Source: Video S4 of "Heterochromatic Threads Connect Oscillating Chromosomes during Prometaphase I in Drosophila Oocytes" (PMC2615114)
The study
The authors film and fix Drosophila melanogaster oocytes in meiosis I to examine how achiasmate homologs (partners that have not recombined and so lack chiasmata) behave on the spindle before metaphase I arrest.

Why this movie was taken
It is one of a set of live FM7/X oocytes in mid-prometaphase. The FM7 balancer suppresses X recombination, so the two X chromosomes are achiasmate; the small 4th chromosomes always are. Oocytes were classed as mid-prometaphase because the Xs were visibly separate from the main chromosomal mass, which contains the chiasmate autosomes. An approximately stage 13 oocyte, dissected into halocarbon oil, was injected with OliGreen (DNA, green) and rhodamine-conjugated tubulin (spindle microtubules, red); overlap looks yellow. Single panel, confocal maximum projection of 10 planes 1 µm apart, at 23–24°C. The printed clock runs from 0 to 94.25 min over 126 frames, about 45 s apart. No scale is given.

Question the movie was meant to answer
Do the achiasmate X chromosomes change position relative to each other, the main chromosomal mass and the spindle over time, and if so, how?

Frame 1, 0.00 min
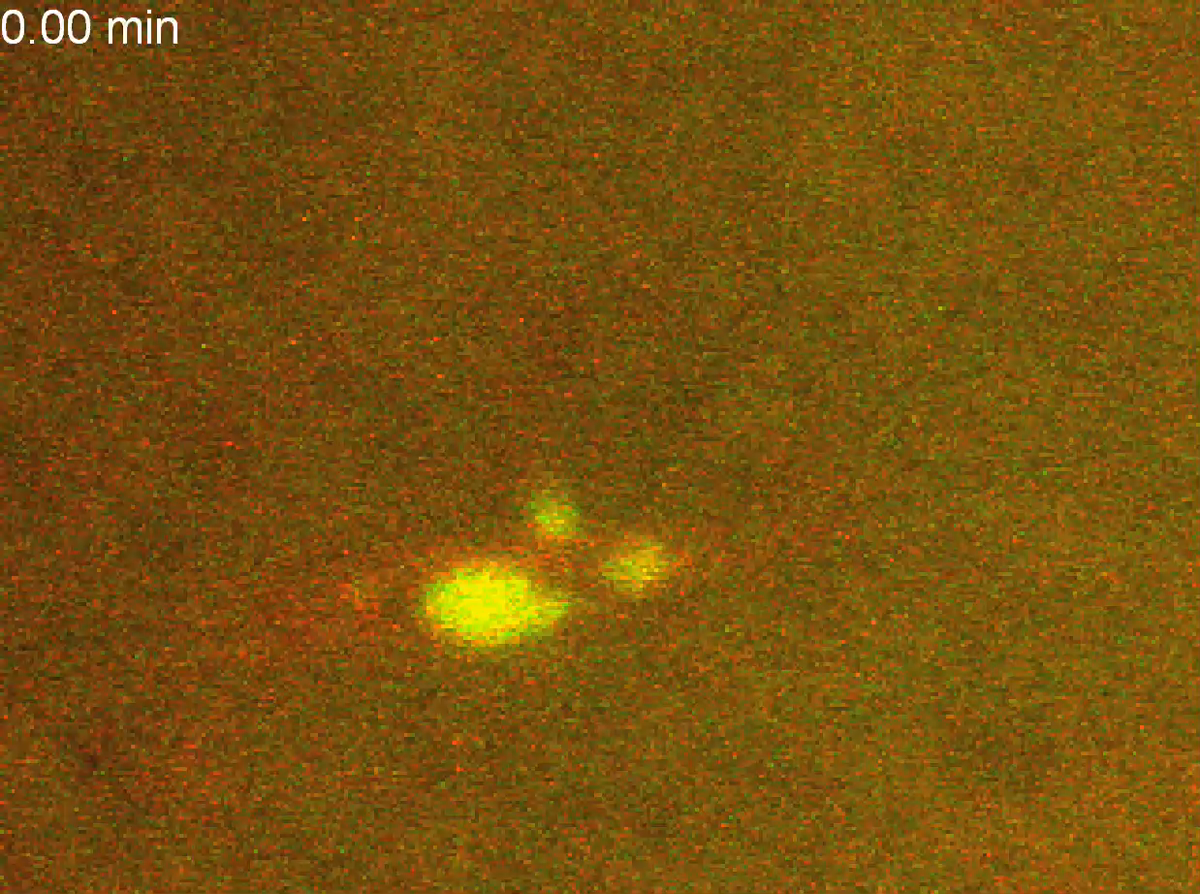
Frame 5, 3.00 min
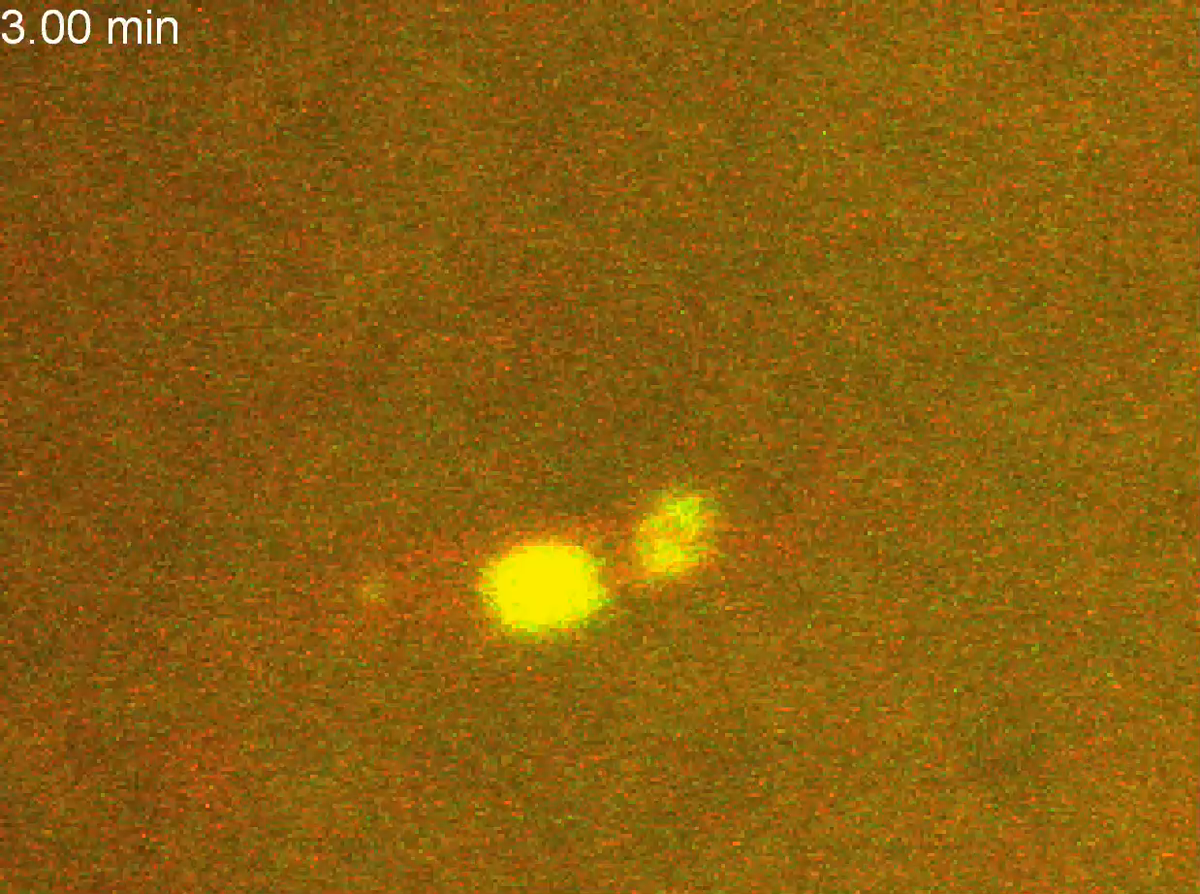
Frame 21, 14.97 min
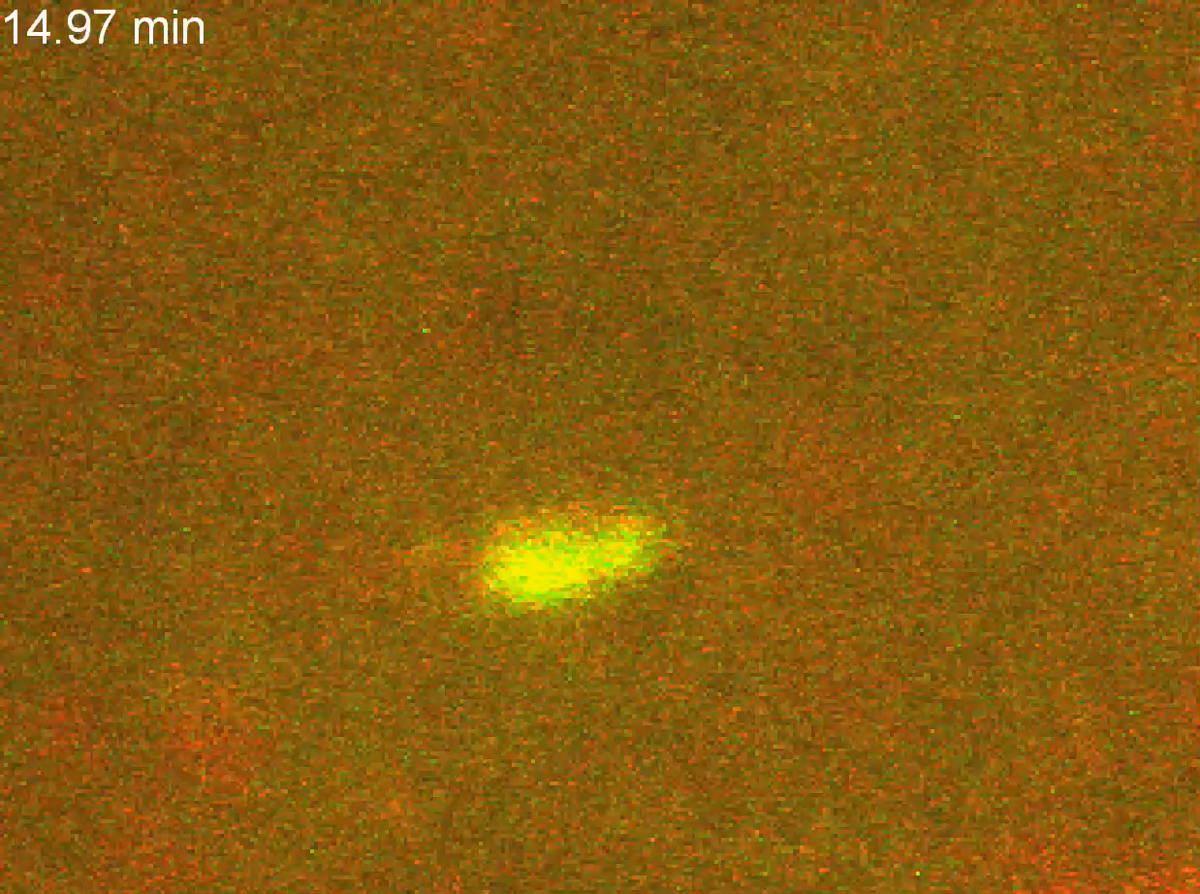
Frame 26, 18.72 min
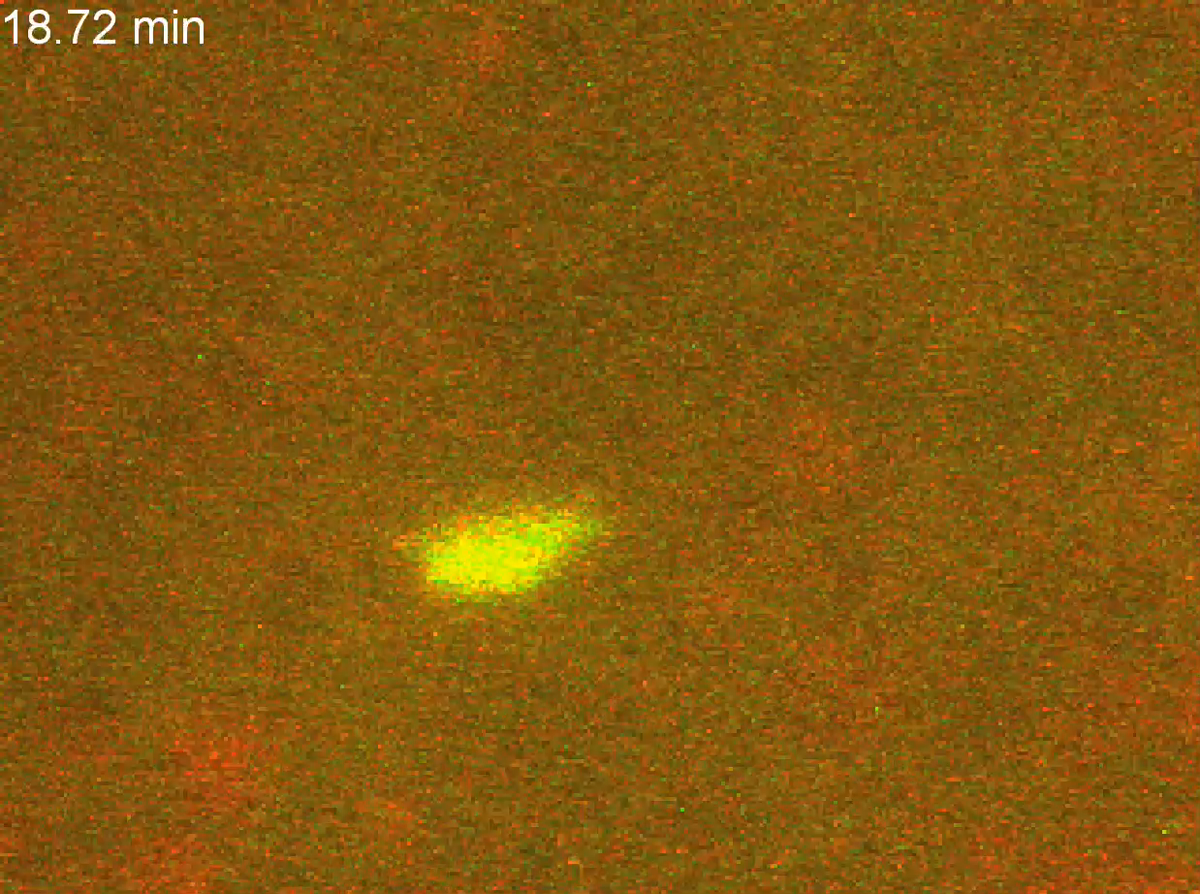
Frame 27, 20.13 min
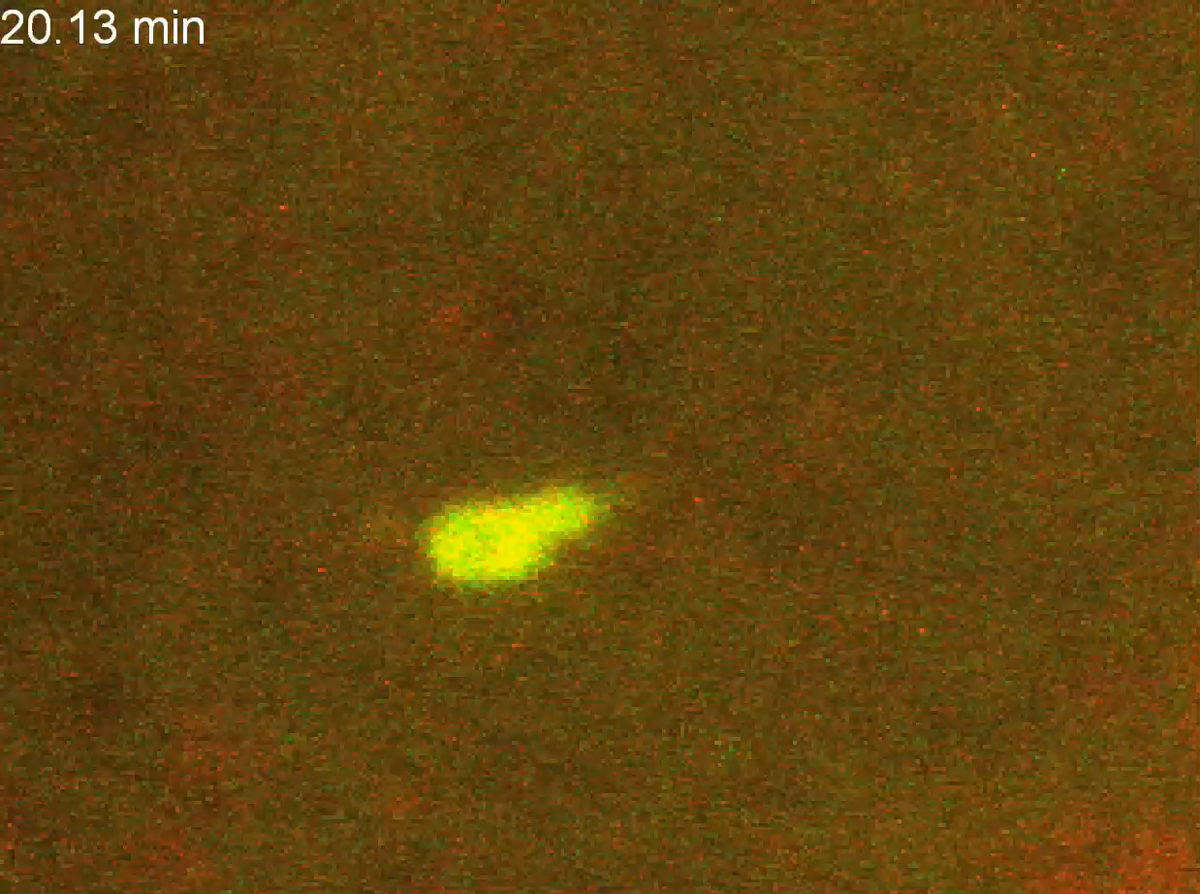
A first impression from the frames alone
The X pair turns to lie along the presumed spindle axis before docking, so it could be bi-oriented while still off to one side. Seen: two separate DNA bodies meet. The pair first lies across the line to the autosomes (frames 4-5), then swings to point at the mass (frame 8), and docks end-on (frames 11-15). From established knowledge, bi-orientation depends on which pole each centromere is attached to, not on lying on opposite sides of the autosomes. Inference: the swing could be the moment when one X attaches toward each pole, after which the linked pair moves inward as a unit. The notes treated 'same side' as not bi-oriented, which may be too strong. Both Xs attached to one pole, or passive rotation, would look the same.

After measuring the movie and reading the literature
Paired X chromosomes swing in line, then dock
In one fly egg cell the two unrecombined X chromosomes meet, rock about, line up end-on to the other chromosomes and move in to join them, but nothing in the movie shows that they are attached to opposite spindle poles.

The test that would settle the interpretation, a label on each X centromere, is absent from these movies. What follows is therefore about movement, in one oocyte.

The two X chromosomes start apart on the same side of the autosomes, meet within a minute, and return to the autosomes as a pair. The turn before docking is real in this 1 of 1 oocyte. Fitting two bodies to the pair gives angles to the pair-autosome line of 35, 46, -83, 40, 29, 16, 4 and -5 degrees in frames 2-9, and a second method agrees. The pair is plainly crosswise only at frame 4. It rocks and then settles, so this is less a single swing than the end of tumbling.

Inward travel begins at about the same moment. The pair holds at 140-148 px from the autosomes, moves out to 178 px at frame 7, then closes to 101 px by frame 13. The two bodies draw apart briefly, from about 1.0 to 1.4 um, and relax again. This coincidence and stretch are the evidence in favour of the first reader's idea; they come from one event, and both bodies were moving outward as the stretch began.

The proposed meaning, that the pair bi-orients while off to one side, is not supported. The spindle is barely visible. In 9 of 9 fixed FM7/X oocytes with both Xs on one side, the paper found both centromeres facing the near pole, and its model draws them so. Those pairs need not include the short returning phase, so the idea survives at about one in ten.

None of 5 other movies repeats the sequence, and only two bear on it. In S7 the rejoined pair, identified from Fig 4, lies roughly along the spindle for about 8 minutes before moving in; its two Xs are unresolved, so this is weak. In S10, a nod mutant, the pair turns crosswise and travels in while crosswise. This is the kind of case the first reader named as refuting, but Nod, which pushes chromosomes toward the midzone, is defective there.

The simplest account, inferred, is that a rejoined pair is buffeted on a narrow spindle and lies along the fibres as it slides inward, with unstable attachments as the authors propose. Same-pole attachment of both Xs would look alike. Fig 3 already shows the crosswise, oblique and end-on pair, while the text read reports only that the Xs associate and return. A later Drosophila model has same-pole homologs corrected by lateral movement. What is left as new is an unremarked, measured detail of a published event.

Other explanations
1. Bi-orientation while still on one side (the first reader's idea; about 12%). For: alignment coincides with inward travel (1 of 1); body separation rises to 1.41 um at frame 7. Against: 9/9 fixed same-side FM7/X oocytes had both centromeres toward the near pole; the stretch lasts two or three frames, starts with outward motion of both bodies, and separation is back to 1.0 um during most of the inward travel. Not excluded: those 9 need not include the brief returning phase, and the paper notes a few exceptions to centromeres facing the near pole, such as an FM7 turned round in Fig 5D (text and legend).
2. Both Xs attached to the same pole, one behind the other, then released or pushed inward (about 25%). For: fixed data; outward excursion at frames 6-7, then return. Against: no direct evidence; it overlaps the best explanation and cannot be separated from it here.
3. Tilt out of the plane in the projection as the sole cause (about 5%). For: 2D projection; large jump at frame 4. Against: separation stays near 1.0 um while the angle changes.
4. Noise, drift or splice (<1%): two fits agree and angles are relative to the mass.
Remaining few per cent: other causes.

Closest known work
Nearest: PMC2615114 (source, opened): the same event pictured in Fig 3, same-side centromeres reported facing one pole. Left as new: only the measured turn and its timing, in one oocyte.
PMC2631148 (commentary, opened): threads may let linked achiasmate homologs bear tension and be oriented and moved along the spindle; no turn reported.
PMC4608789 (passages opened): Drosophila oocyte model in which two homologous centromeres move laterally to one pole and one then moves toward the other in a CENP-E-dependent way. Same kind of correction step; no live X pair in the passages read.
PMC4321026 (passages opened): fixed oocytes with compound chromosomes, Xs and 4s sometimes on one side in prometaphase; co-orientation likely set before congression. No turn in the passages read.
PMC4755749 (passages opened): human bivalents rotated 90 degrees through split sister kinetochores; different cause.
PMC10329006, PMC12540835 (abstracts only): orientation along the axis in C. elegans oocytes; end-on attachment starting congression of polar chromosomes.
Gilliland 2009 (Dev Biol) is cited but did not come up in the search.

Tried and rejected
Finding the spindle axis from averaged red: too weak and contaminated by DNA bleed-through, giving only a rough band. Following which X leads: identity is lost at frames 3-5. Measuring the last merge after frame 17: splitting failed or was unreliable. S5 as a repeat: the pair is one compact body (60 x 49 px at frame 9), so its angle says nothing about the two Xs. The transient rise in separation as tension: kept only as a lead, in one oocyte.

